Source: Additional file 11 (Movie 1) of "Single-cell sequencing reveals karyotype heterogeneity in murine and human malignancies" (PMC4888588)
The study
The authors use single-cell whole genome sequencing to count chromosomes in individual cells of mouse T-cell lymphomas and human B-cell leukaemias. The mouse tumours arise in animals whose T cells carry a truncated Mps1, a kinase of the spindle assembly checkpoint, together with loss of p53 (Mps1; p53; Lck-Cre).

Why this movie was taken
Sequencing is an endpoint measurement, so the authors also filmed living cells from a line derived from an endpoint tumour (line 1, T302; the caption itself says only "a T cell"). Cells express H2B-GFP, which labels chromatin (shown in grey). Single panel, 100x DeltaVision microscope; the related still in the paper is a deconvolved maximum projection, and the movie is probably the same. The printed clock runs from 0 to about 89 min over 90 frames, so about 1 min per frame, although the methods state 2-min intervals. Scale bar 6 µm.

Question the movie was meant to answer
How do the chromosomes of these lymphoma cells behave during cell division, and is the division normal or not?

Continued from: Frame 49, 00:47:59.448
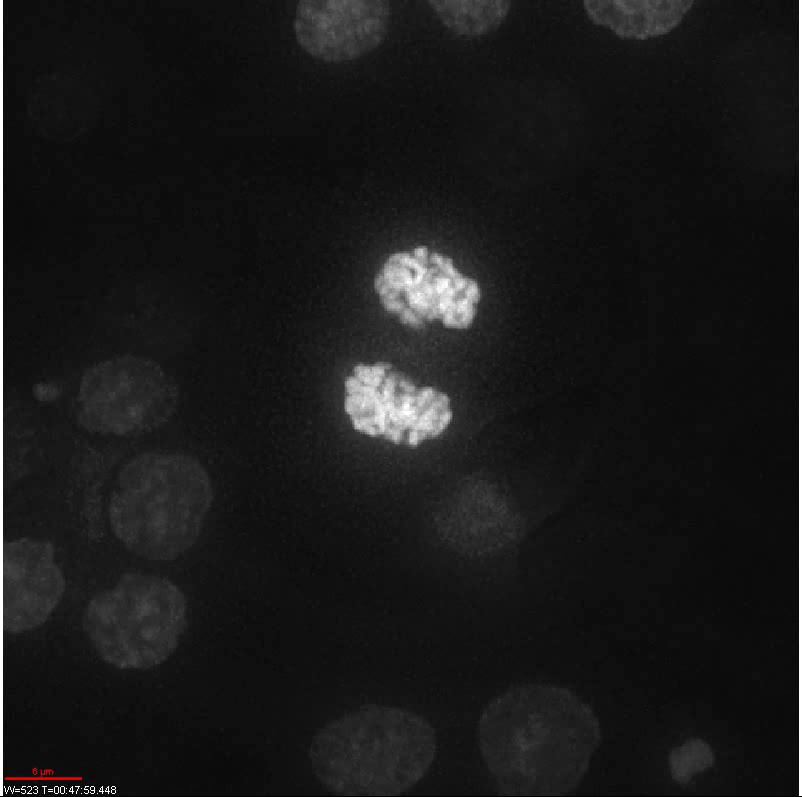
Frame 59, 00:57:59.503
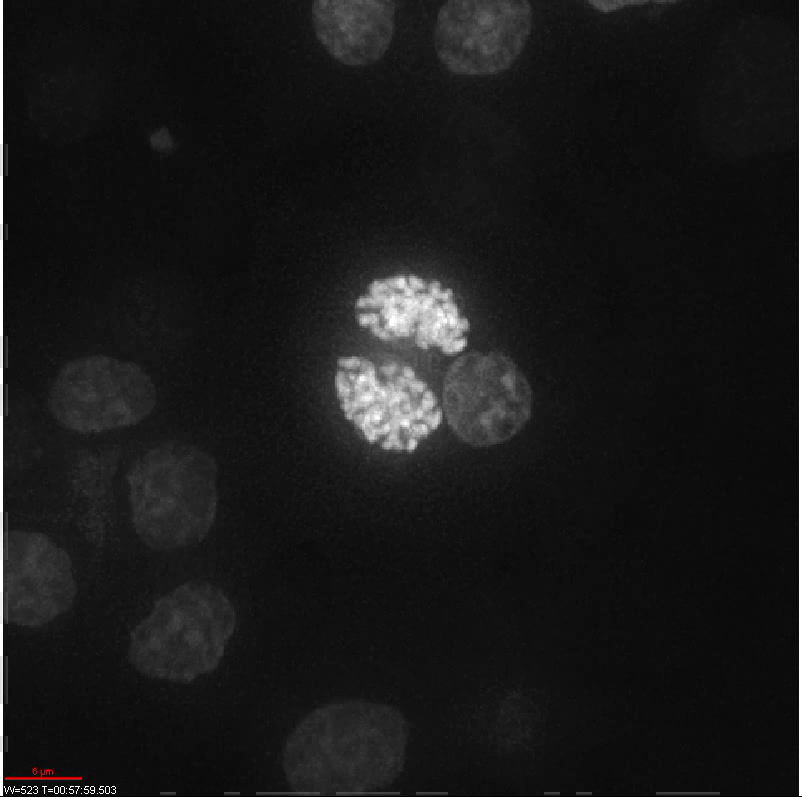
The dividing cell's daughters are probably beginning to rebuild their nuclei, loosening chromatin into beaded clumps with dark gaps. The coarse cords seen at 48 min have broken up, and the masses cover about 40-45 µm² each, up from about 30 µm² at 35 min. Because this lasts through several changes of orientation, it strengthens the case for decondensation over a face-on view. In other cells, nuclear import through the re-formed envelope drives such swelling; here the envelope is unlabelled. Their brightness says little about condensation, because each daughter carries about three times the H2B-GFP of a daughter of the other division. Texture says more: at 30 min after anaphase onset these masses are still beaded, whereas that other daughter was round and finely mottled at the same age.

The sets draw closer, from about 9.6 µm at 48 min to 8 µm by 50 min, then stay near 7.5 µm. Spindle disassembly and daughters settling together could explain this, as could tilt. One has a sister-facing cleft and the other a bean shape, probably remnants of bent chromosome discs.

I see no separate micronucleus, so the earlier lagging rod was probably incorporated, though into which daughter is unknown.

A neighbouring interphase nucleus moves against one daughter, changing from lobed to round, as expected of a crawling lymphoma cell.

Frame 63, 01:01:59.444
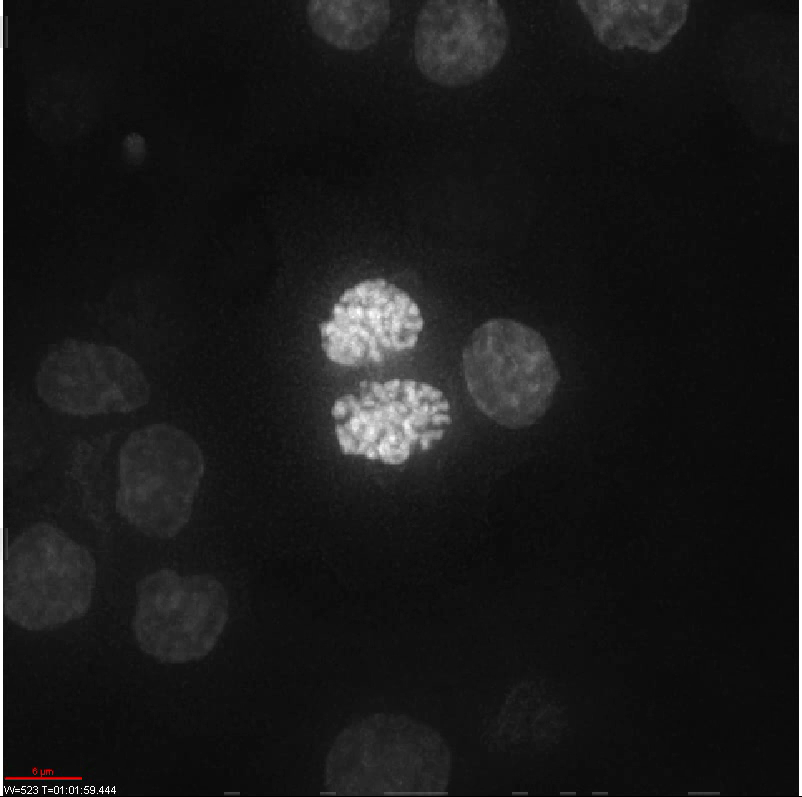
The daughters keep rebuilding their nuclei, but slowly: the H2B-GFP-labelled chromatin stays in coarse beads and cords, and neither mass clearly grows. About 34 min after anaphase onset, decondensation seems to have paused or is too gradual to detect over four minutes.

The bean-shaped daughter becomes rounder, with a smoother edge on one side, while its sister loses its cleft but still shows finger-like ends along one edge. Both could reflect chromatin reshaping inside a new envelope, or just discs seen from another angle. They stay 7-8 µm apart while the line joining them turns about 25°, so the daughters are probably still held together, perhaps by an unseen midbody.

Very faint, loop-like signal appears beside the rounder daughter at 60 min, with a dim patch there again at 62 min. It is far dimmer than chromatin, and similar loops lay beside the cell before anaphase, so it is unlikely to be a micronucleus; its source is unknown.

The interphase neighbour's nucleus moves off and becomes oval, so its close approach was brief, as expected of a motile cell.

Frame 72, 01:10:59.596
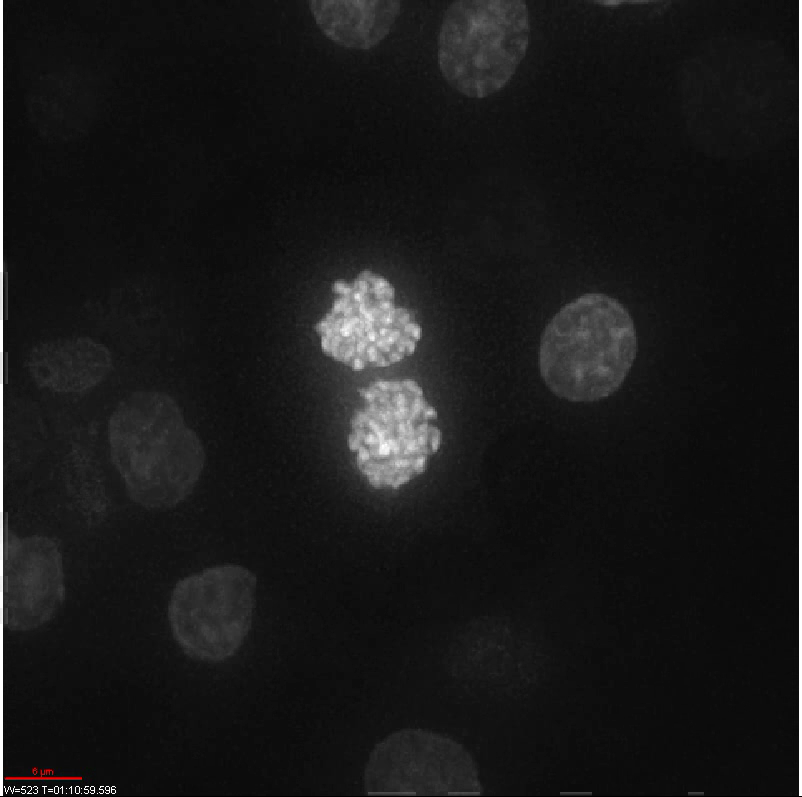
The daughters are still early in nuclear rebuilding. About 43 min after anaphase onset, their H2B-GFP-labelled chromatin remains beaded and no larger overall, although the contrast between beads and gaps has begun to soften slightly. The knobbly outlines give no sign of swelling under a taut envelope. Light exposure prolongs mitosis in human cells expressing fluorescent H2B (PMC10620154), and this cell holds unusually much H2B-GFP, so imaging stress may be slowing its mitotic exit; an intrinsic delay is equally possible.

The masses are nevertheless being reshaped. One daughter is oval until about 66 min, rounds up, then shows a blunt lobe on the side away from its sister by 70 min. The other bears a few knobs at 70 min and is elongated along the division axis by 71 min. Soft nuclei squeezed by moving daughters could do this, as could bent discs turning. Their centres move from 7-8 µm to between 8 and 9 µm apart at the end, which may be early separation or tilt.

I see no bridge or persistent micronucleus. The interphase neighbour keeps moving away, by about 6 µm.

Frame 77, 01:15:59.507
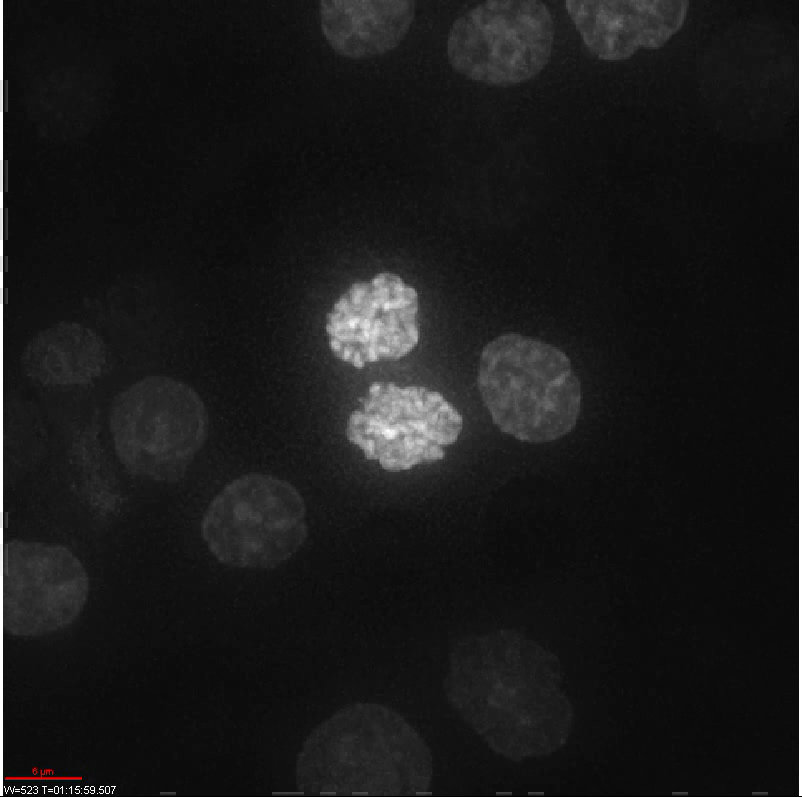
The daughters are still far from a finished interphase texture, though their chromatin is loosening. About 48 min after anaphase onset, the separate H2B-GFP beads begin to merge into a more continuous, cord-like texture from about 74 min, and one side of the rounder daughter has a smoother edge. The contrast between beads and gaps has fallen by about a sixth since 60 min. That fits slow decondensation, but neither mass grows, so a slight focus change could contribute.

The other daughter changes from elongated along the division axis to elongated across it by 73 min, while its sister loses its blunt lobe and briefly shows a notch at 75 min. Such reversible shapes fit turning discs or soft chromatin being squeezed better than growth. The centres stay about 8-9 µm apart, so the earlier widening has not become separation.

The interphase neighbour is no longer moving away: its nucleus returns about 5 µm, flattening on one side as it goes, to lie close to one daughter, probably a crawling cell reversing course.

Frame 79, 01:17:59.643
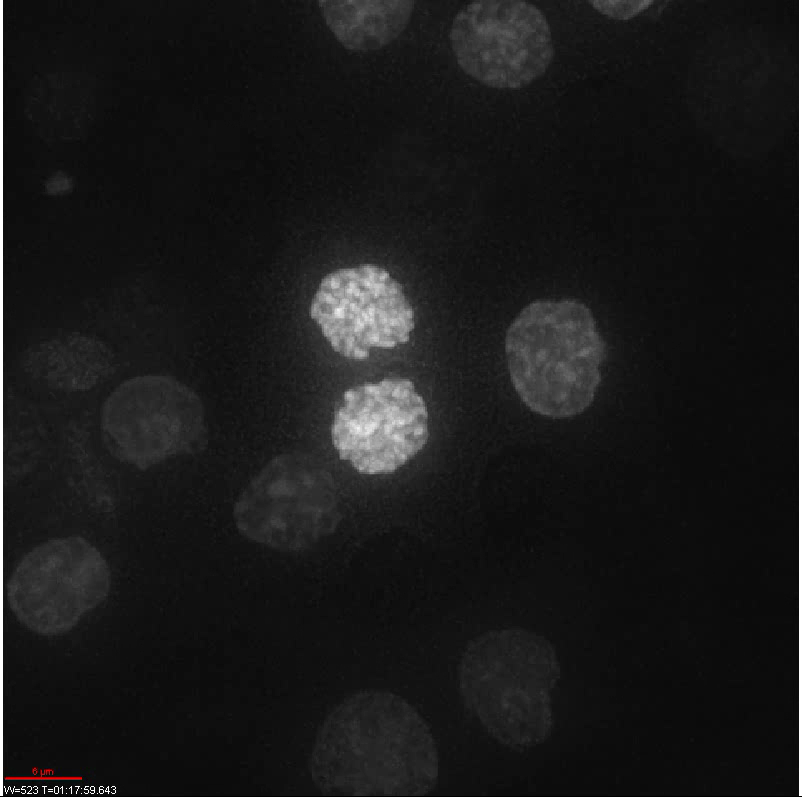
The daughters are rounding up and their chromatin is becoming finer-grained, which strengthens the case for slow decondensation, though orientation could contribute. About 50 min after anaphase onset, the H2B-GFP-labelled daughter that was elongated across the division axis becomes nearly round by 78 min, and its edge is less knobbly. Its sister broadens slightly, to about 8 µm, with small, closely packed beads. A new nuclear envelope enclosing the chromatin would fit these outlines, but there is no consistent growth: one mass broadens while the other only becomes rounder. The broader daughter has a small sister-facing notch, probably a remaining irregularity of its chromatin mass.

Their centres stay about 9 µm apart, and no bridge is visible. The nearby interphase nucleus moves off again by about 3 µm, while another moves a similar distance to the daughters' edge and becomes angular, probably a crawling cell deforming on contact. A small H2B-GFP body that first drifted in from the field's edge at about 48 min comes back into view there, so it is unlikely to be chromatin lost in this division.

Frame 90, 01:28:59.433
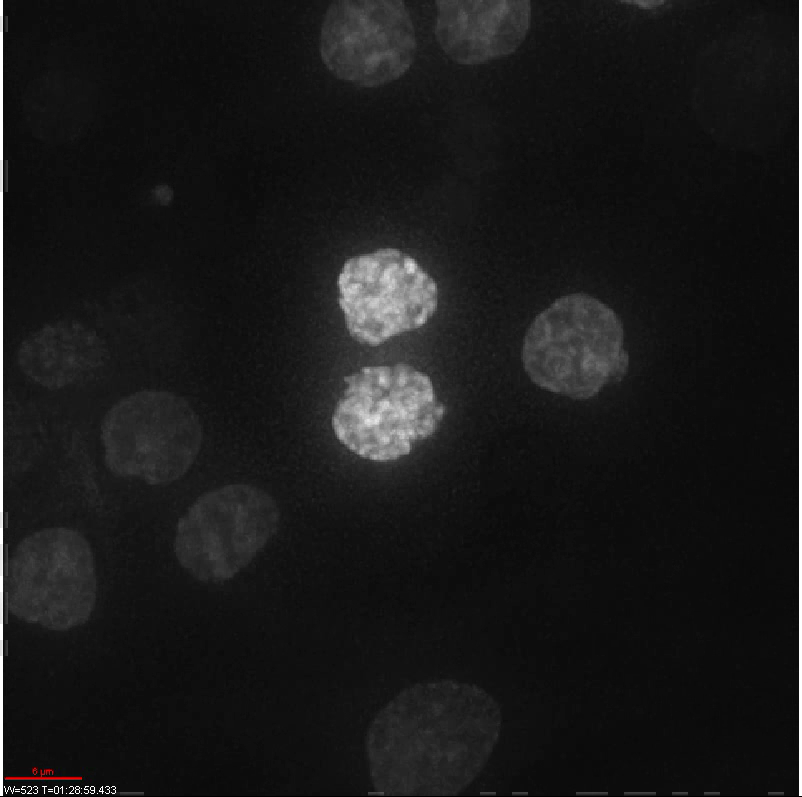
The daughters are slowly rebuilding interphase nuclei, though about 61 min after anaphase onset they look unfinished. Both nuclei become compact and smoother-edged by 80-82 min, but one is again slightly knobbly and indented by 85-89 min. By 87-89 min the H2B-GFP beads blend into coarser, marbled chromatin with dark spaces, best seen in the rounder daughter. This supports gradual decondensation, probably inside a re-formed envelope. Neither daughter clearly swells further, but both approach neighbouring nuclei in size. Their centres stay about 9 µm apart.

A faint loop appears beside the rounder daughter at 87 min but not at 89 min; such loops have come and gone since before anaphase, so it is probably not a nuclear bleb. The other daughter carries a small knob at 89 min, too late to know whether it persists. The small H2B-GFP body drifts inward about 8 µm, probably as cell debris.

Overall, this cell divides in a bipolar way, with one transient lagging rod and no lasting bridge or micronucleus. The two daughters look similar in size, but chromosomes cannot be counted here, so missegregation remains possible.

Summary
The T302 lymphoma cell condenses its chromosomes, gathers them at the spindle equator, and pulls the sisters into two daughters. At 0 min its H2B-GFP-labelled chromatin is condensed but unaligned. By 4 min chromatin-poor channels, probably spindle paths, divide it. A short chromosome or fragment lies apart until about 6 min, then seems to join the rest. By 23 min the chromosomes form a rosette, probably a ring seen down the spindle axis.

Between 27 and 28 min the sisters separate, as expected when APC/C activity leads to cohesin cleavage. They are nearly 10 µm apart by 30 min. A short rod lags at 29-30 min and is indistinguishable by 31 min. The sets compact, rock together until about 41 min, then turn independently from 42 min, probably as the midzone loosens. Their chromatin becomes beaded by 58 min, then slowly softens and is marbled by 89 min, suggesting gradual nuclear re-formation. Spindle, envelope and cell surface are unlabelled.

A second cell at the field's edge also divides. Its anaphase begins at about 16 min, with the sister set out of view, and the visible daughter is smooth and oval by 27-28 min.

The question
This movie answers the question partly. The central division looks bipolar and nearly normal: an ordered rosette by 23 min, two sister sets at 28 min, and two daughters of similar size and H2B-GFP signal by 89 min, without a lasting bridge or clear micronucleus. The lagging rod at 29-30 min is the main abnormality. It probably reached one set, but possibly not the correct daughter, so missegregation remains possible; signals matching within 5-10% would not reveal one chromosome in about 40. Anaphase after at least 27 min of mitosis argues against complete checkpoint loss, since inhibiting Mps1 in human HCT cells shortens the time to furrowing to about 10 min (PMC2858645), but no misaligned chromosome tested whether the checkpoint is intact. One fully filmed cell cannot give an error rate for the line: in another movie of this study, a cell forms a similar rosette yet does not divide into two equal sets.

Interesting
1. The two dividing cells leave mitosis differently. The edge cell's daughter has a smooth nucleus about 12 min after anaphase begins and fine mottling by 25-30 min, while the central daughters are still beaded after 40 min. Confidence in the difference is moderate to high, in its cause low. Each central daughter carries about three times more H2B-GFP, so light damage or histone overload are possible, as are intrinsic delays. Compare cells across H2B-GFP levels and light doses, with lamin and nuclear import labelled.

2. Brightness is a poor guide to condensation here. The central cell was several times brighter than its neighbours from the start. Within its daughters, area rises from about 30 to 45 µm² and mean signal falls by about a quarter from 35 to 89 min, while total signal is kept. Confidence in slow spreading is moderate, because discs turning face-on add to it. Three-dimensional volumes would settle this.

3. The sister sets rock as a unit, pivot separately, then draw closer, from about 9.6 µm at 48 min to 7.5 µm by 52 min. Changing midzone and midbody links could explain this. Confidence is moderate for the motion, low for the cause. Label tubulin and membrane, and track in three dimensions.

